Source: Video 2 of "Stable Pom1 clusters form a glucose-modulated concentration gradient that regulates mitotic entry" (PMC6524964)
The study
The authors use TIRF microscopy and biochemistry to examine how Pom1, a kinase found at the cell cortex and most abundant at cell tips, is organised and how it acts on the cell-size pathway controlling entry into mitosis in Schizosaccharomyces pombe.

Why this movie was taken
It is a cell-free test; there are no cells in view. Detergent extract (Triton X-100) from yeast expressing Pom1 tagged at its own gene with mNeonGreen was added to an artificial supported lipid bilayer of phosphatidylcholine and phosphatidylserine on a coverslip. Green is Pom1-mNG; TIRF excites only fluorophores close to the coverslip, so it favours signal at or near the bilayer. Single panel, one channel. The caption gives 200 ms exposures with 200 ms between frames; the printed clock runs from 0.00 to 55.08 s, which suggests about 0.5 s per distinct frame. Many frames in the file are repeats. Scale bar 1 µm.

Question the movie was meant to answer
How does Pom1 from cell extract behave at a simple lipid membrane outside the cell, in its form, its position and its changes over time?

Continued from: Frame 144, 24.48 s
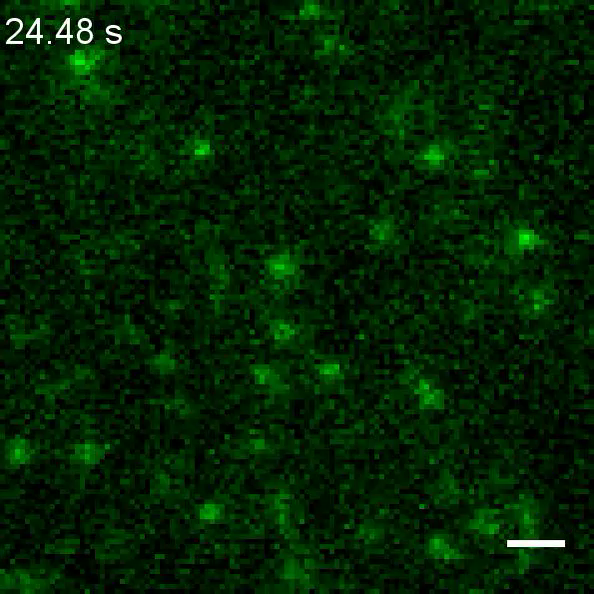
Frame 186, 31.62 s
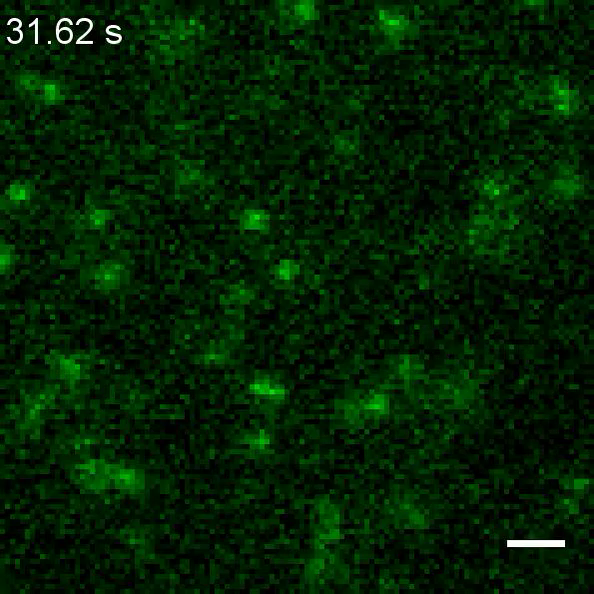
Pom1 is held for several seconds at one spot near the centre while its neighbours come and go. A dim cluster there at 24.48 s is compact and bright about 0.1 µm away by 24.99 s and keeps its place through 29.58 s. That probably reflects capture and tighter seating, possibly with added Pom1. At 30.09 s only a weak, spread signal lies about 0.25 µm away, yet half a second later a compact punctum is back within about 0.1 µm of the original spot, and by 31.11 s it has regained its brightness. The cluster may have loosened and reseated, or another may have taken its place. Such a quick, exact return favours a local trap, such as a bilayer defect.

The lower-left spot filled since 18.36 s stays so until 28.05 s, and another lower-left spot used earlier holds Pom1 again from 26.52 to 29.58 s. Other binding is shorter. A punctum to the upper left of the near-central one holds from 28.05 to 29.07 s and is gone a second later, while a very bright cluster farther left appears at 30.09 s and is lost by 31.62 s. It could have landed or gathered Pom1 from a dimmer neighbour. The overall signal is nearly level across these seconds.

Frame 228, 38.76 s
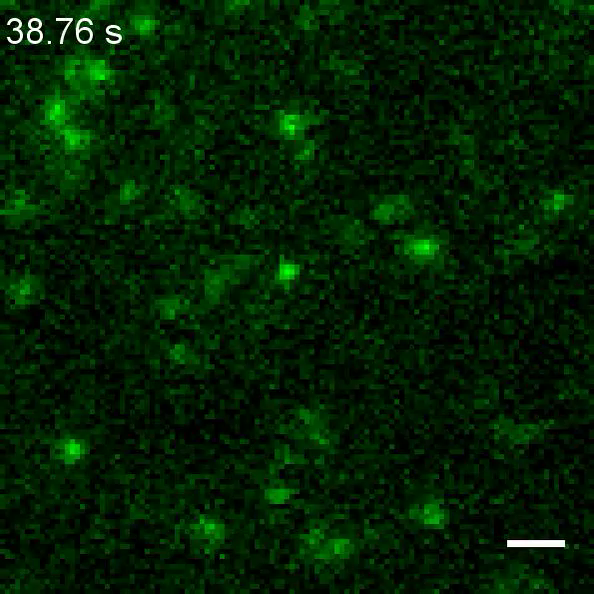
Pom1's longest-held cluster in this interval now looks pinned rather than just slow. The compact punctum near the centre is within about 0.1 µm at every moment sampled from 31.62 to 38.76 s, extending an occupancy that began near 24.5 s and was broken only at 30.09 s. A cluster on fluid lipid would wander about 3 µm in 7 s at a few tenths of a µm²/s, so it has probably caught on a bilayer defect or the glass. It brightens early and shows no progressive dimming. Unless fresh Pom1 replaces bleached molecules, bleaching is therefore too slow to explain many sub-second losses elsewhere.

Right of centre, another cluster holds equally tightly from 35.19 to 37.23 s, brightening then dimming, and is gone by 38.76 s. Left of centre, a broad signal sharpens into a very bright cluster at 35.19 s, dims nearly in place by the next sample, then disappears by 37.23 s. Pom1 may have gathered there before being released, although closer seating on the lipid could also cause the rise. Clustered puncta at upper left fit continued arrival.

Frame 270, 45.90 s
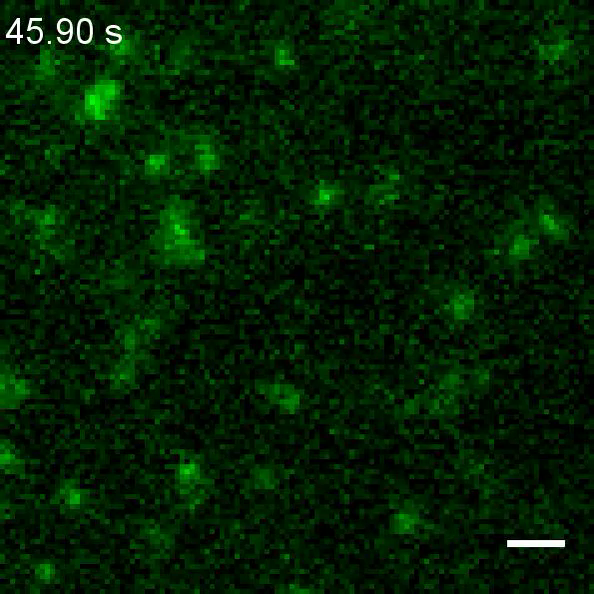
Pom1's most tightly held cluster finally leaves, so even a pinned assembly is not permanently attached. The compact punctum near the centre stays within about 0.1 µm through 44.37 s, nearly 20 s after the spot was first filled, and is absent from 44.88 s on. On the way it vanishes altogether at 41.31 s, while its neighbours stay sharp, and is back in place and at least as bright at 41.82 s, much as it dropped out at 30.09 s. Such an off-and-on fits release followed by immediate recapture at a trap, or a cluster briefly lifting away. mNeonGreen itself can photoswitch (PMC6031688), so a cluster of very few molecules could also blink. The final loss could be release, breakup or bleaching.

Meanwhile, a second cluster near the upper edge holds equally tightly from 41.82 to 45.90 s, so stable capture is not confined to one spot, although another trap could explain it. Elsewhere, retention is brief: a very bright upper-right cluster at 43.35 s is gone a second later. Two broad, bright signals now at upper left could be newly landed clusters or mobile Pom1 gathering. The overall signal is nearly level over this interval, though far below the start.

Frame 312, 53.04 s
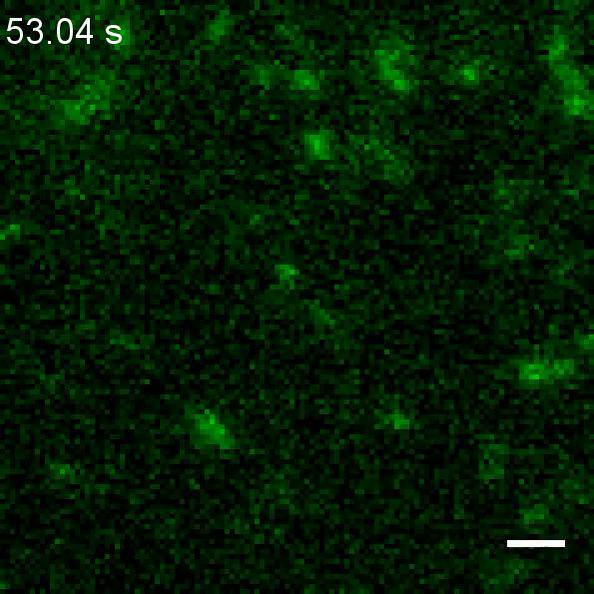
Pom1 is captured again at the very spot where its most tightly held cluster was lost. Near the centre, a faint signal at 49.98 s sharpens into a small cluster by 50.49 s and stays through 53.04 s, within about 0.1 µm of the place that emptied by 44.88 s. A chance landing that close and that stable is unlikely, so the trap probably belongs to the bilayer or glass rather than to one Pom1 cluster. A single aggregate that went dark for about 5 s cannot be excluded.

The clusters noted at 45.90 s disperse. The two broad, bright upper-left signals are gone a second later, so any gathering there was brief. The upper-edge cluster stretches and shifts about 0.2 µm at 46.92 s and is gone by 49.47 s. It probably loosened before leaving or wandering off.

At 49.47 s much of the signal is broad and diffuse, with few compact puncta; a second later compact puncta are numerous. Many mobile clusters may have slowed; a sharp punctum present at 49.47 s argues against simple defocus. A cluster near the upper right sharpens and brightens by 51.51 s, then becomes dimmer and elongated, fitting tighter binding followed by loosening.

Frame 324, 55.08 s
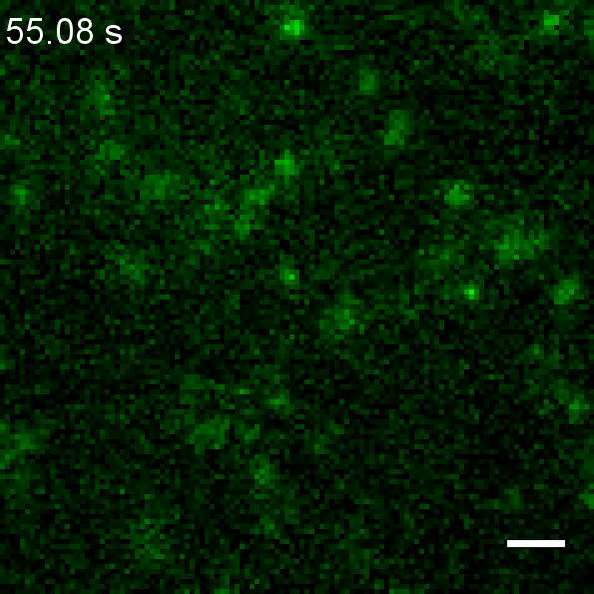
Pom1 is still being held, loosened and replaced as the recording ends. The small cluster near the centre stays within about 0.1 µm throughout, about 5 s at the spot it refilled, so the trap there can hold Pom1 for seconds more than once. A second cluster, at the right edge, appears by 53.55 s and keeps its place, losing about half its signal only in the last half-second. At 55.08 s a punctum also lies at the left-edge site that emptied after 16.83 s, a single sighting that chance could explain.

Around them, turnover is fast. Two bright neighbours in the upper middle are lost between 53.55 and 54.06 s, and the elongated lower-left cluster gives way to a branched signal over 1 µm long, probably loosening and wandering. A compact punctum near the upper edge has probably just landed, though it could have slid in from outside the view.

Puncta remain numerous but are mostly dimmer, and the overall signal is roughly 60% below its start, through bleaching, net release or both. Pom1 therefore forms dynamic clusters at a simple bilayer without cell architecture, but extract proteins may contribute, and the movie does not show where the clusters assembled.

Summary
In fission yeast, other work shows that Pom1 binds anionic lipid at cell tips, that autophosphorylation promotes its release, and that it restrains Cdr2, delaying mitotic entry. Single Pom1 molecules in cells stay on the membrane for only about 1 to 3 s, probably exchanging within longer-lived clusters (PMC6555594). Here Pom1 from extract meets only a phosphatidylcholine/phosphatidylserine bilayer.

Discrete, unevenly bright Pom1 assemblies are present from 0.00 s and persist to 55.08 s. Most turn over fast: only about one bright punctum in seven is still within 0.1 µm half a second later, against about one in a hundred by chance. Others probably move up to about 0.8 µm in that time, consistent with diffusion of one to a few tenths of a µm²/s. A minority are held: the left-edge site is filled from 0.51 to 16.83 s, and a near-central one from about 24.5 to 44.37 s with two single-sample gaps. Some emptied sites fill again, the near-central one from 49.98 s to the end.

The overall signal falls by roughly 60%: a quarter in the first half-second, most of the rest by about 25 s, and little later. Bleaching, net release or both could cause this.

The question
Partly answered. Pom1 forms dynamic clusters at a simple bilayer, without an intact cell, tip or cortex to place them. Their form is clear at 0.00, 3.06, 24.48 and 55.08 s. Turnover at 0.00–1.02 s and the new cluster at 4.59 s support movement and probable landing; retention near the centre and its loss by 44.88 s show long but finite holding. In the paper's movie of an intact cell, cortical Pom1 puncta also come and go within seconds.

The movie does not show whether clusters assembled on lipid or arrived preformed, whether Pom1 binds without extract partners, or how many molecules each contains. Sampling near 0.5 s leaves most tracks ambiguous, and there is no view of lipid integrity, kinase activity or an unfused-mNeonGreen control.

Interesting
1. Particular spots catch Pom1 repeatedly. The near-central site empties by 44.88 s and refills from 49.98 s; the top-right one is filled until 2.55 s and again from 6.12 to 11.73 s; the right-hand one is filled from 0.00 to about 5 s, near 13–15 s, and on and off later. Among clusters lasting at least about 1.5 s there are sixteen pairs of episodes within 0.15 µm, counting repeats at one site, against about one expected by chance. Reuse is fairly certain; the cause is not. Bilayer defects, bare glass or trapped lipid vesicles could act as traps, so the longest dwell times may describe the support rather than Pom1's own affinity. Test with a lipid dye, lipid FRAP and varied phosphatidylserine content.

2. Held clusters recover after dimming or vanishing: at lower left (10.71–11.22 s) and near the centre (lost at 30.09 and 41.31 s, back by the next sample). Permanent bleaching alone cannot explain this. Exchange of Pom1, a change of height or blinking of a few mNeonGreens could. Recovery is fairly certain; exchange is a guess. Test by mixing extracts carrying two Pom1 tags, by bleaching single clusters and by comparing fixed mNeonGreen. Kinase-dead Pom1 or ATP depletion would test whether phosphorylation drives release.

3. The near-central cluster is as bright at 43.35 s as at 26.01 s, although the overall signal is far below its start. Either bleaching of held Pom1 is slow or its molecules are replaced. Confidence is moderate. Test by changing laser power and frame interval and seeing whether the decline and the losses follow the light dose.

